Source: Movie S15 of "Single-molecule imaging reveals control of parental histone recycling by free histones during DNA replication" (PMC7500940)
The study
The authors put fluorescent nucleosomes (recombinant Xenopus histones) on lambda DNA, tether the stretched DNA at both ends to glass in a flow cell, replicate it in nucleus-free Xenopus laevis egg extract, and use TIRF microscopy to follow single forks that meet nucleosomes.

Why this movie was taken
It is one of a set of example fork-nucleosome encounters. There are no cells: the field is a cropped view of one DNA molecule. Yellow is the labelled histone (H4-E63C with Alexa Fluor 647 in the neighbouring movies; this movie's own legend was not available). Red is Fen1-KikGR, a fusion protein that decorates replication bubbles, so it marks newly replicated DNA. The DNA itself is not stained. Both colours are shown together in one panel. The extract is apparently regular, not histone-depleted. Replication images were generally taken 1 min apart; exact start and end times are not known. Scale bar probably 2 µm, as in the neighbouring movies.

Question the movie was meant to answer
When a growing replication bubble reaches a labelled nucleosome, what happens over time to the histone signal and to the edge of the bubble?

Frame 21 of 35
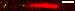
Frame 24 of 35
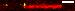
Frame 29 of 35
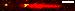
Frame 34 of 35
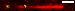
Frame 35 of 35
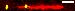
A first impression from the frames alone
The supposed passage may be a second bubble, leaving the histones in an uncopied gap. Seen: Fen1 beyond the histones is faint in frames 25-27. It reaches roughly 1 µm by frames 29-30, then lengthens by only about 0.1-0.2 µm relative to the histones through frame 35. That resembles the abrupt appearance of the first tract in frames 7-8 more than a fork moving steadily outward. A Fen1-poor notch lies on the bubble side of the histones in frames 26-27 and again in frames 33-34. Inference: an origin may have fired between the middle and far nucleosomes, and two converging forks may now sit on either side of a nucleosome that was never copied. The apparent local retention would then need no histone transfer. The notes mention a merging bubble but not this outcome. Refilling of the notch in frame 35, and Fen1 fluctuation elsewhere on copied DNA, still allow passage.

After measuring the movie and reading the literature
Stalled copying most likely passed the retained histones
In this one molecule the copied DNA beyond the labelled histones most likely came from the stalled copying machinery moving on, because similar dark notches open later in DNA that was already marked as copied, but a new start site within about 0.3 µm of the histones cannot be excluded.

Did the bubble pass the middle histones, or did another bubble open beyond them and leave them on uncopied DNA? The decisive tests, nascent-nucleotide labelling and a late block of origin firing, cannot be run on this movie, and there is only one such event.

Seen. The left fork stalls beside the histones until about f24. Faint Fen1 then appears just outside them, is strong by f30 about 1.1 µm out, and extends little afterwards. A bubble-side notch falls below half the plateau in 4 of 11 frames, f27 and f33-35; f26 is marginal. The reader's description is largely right.

Abruptness is undecided. At a 20-25% threshold the edge moves outward in steps like those of the same fork before it stalled, at 0.22 ± 0.03 against 0.27-0.29 µm/min. At 35% it jumps 5.1 px between f27 and f28, which favours the reader. But S14, where Fen1 also spreads past histones, jumps 7 px in one frame, so jumps are not specific.

The notch is poor evidence of uncopied DNA. In S14 a site at about 0.9-1.0 of plateau after the fork passed falls to 0.14-0.24 in f32-35 and stays dark in Fig. 4C. In S15 the notch refills in f31 and reopens in f34. The separate Fen1 channel in Fig. 4D shows, by eye, red across the histone site in f28-33, though contrast-stretched. The dip directly under the histones is a clipping effect.

Against this reading: a narrow dark line in f25-27, dips commoner beside histones than away, and late separate patches in Fig. 4E/F despite p27. In S9, after two bubbles nearly meet at a nucleosome, the flank reads 0.2-0.4, like S15 f33. A gap of 2 px or less, or an origin within 0.3 µm, would not be resolved. Stall-to-transfer is no commoner without p27 (13.6% of 59 against 15.6% of 45), a weak and confounded point against extra origins.

Verdict: restart and passage about 80%, second bubble about 12%, for this molecule alone. The authors already label it stalling followed by transfer. What they do not discuss, in the passages read, is the alternative or the notch. The cause of the notch, and restart itself, are inferred.

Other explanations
1. Second origin beside the histones with two forks flanking an uncopied nucleosome: about 12%. For: items listed as against above; late patches in Fig. 4E/F. Against: no clearly detached onset; red across the site in f28-33; reopening of a filled notch. Positive control S9: before two bubbles meet at a nucleosome the gap is near or below zero at its minimum in all of f6-14 and several px wide in f6-11. But once they have nearly met (S9 f15-17) the flank reads 0.2-0.4, like S15 f33, so a gap of 2 px or less would look like our notch. An origin within about 0.3 µm (roughly 1 kb) is unresolvable.
2. Histones lying over, not on, the DNA: about 3%. Against: both labelled spots drift by about 2 px together in f25-35.
3. Notch purely display or codec artefact: about 5%. Clipping is excluded for the flank; f34 is dark in the Fen1-only panel.
4. Fen1 specifically depleted near retained histones: compatible with passage; suggested in S15 and S14, not established. In S14 a second gap lies farther from this site (px 43-47).

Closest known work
Nearest: PMC7500940 (source, opened): same molecule, called stall then transfer. Left as new: only the unproved alternative, and the unremarked Fen1 notches.
PMC8056035 (review, opened): Fen1-mKikGR competes with Fen1 and is retained on nascent DNA; p27 limits firing; same four fates. Passages read do not mention notches or this alternative.
PMC12839341 (review, opened): passages found did not bear on it.
PMC8394201 and PMC8682755 (abstracts only): origin firing in extract; replisome disassembly after convergence; neither concerns a trapped nucleosome. PMC7608748 (termination), cited by the review, was not opened.

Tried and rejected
First report's claim of gradual growth: narrowed, because it fails at 35% and 50% thresholds. Dip under histones as missing Fen1: rejected by clipping simulation. Pooling near/away dips across movies: rejected, S11 is broken up (41% of away positions below 0.5). p27 as proof: rejected, late patches exist. S9 as a clean control: limited once bubbles nearly meet. Red speck near the middle histones at about f9 in Fig. 4D: one frame only, not used. No consecutive duplicate frames flagged.

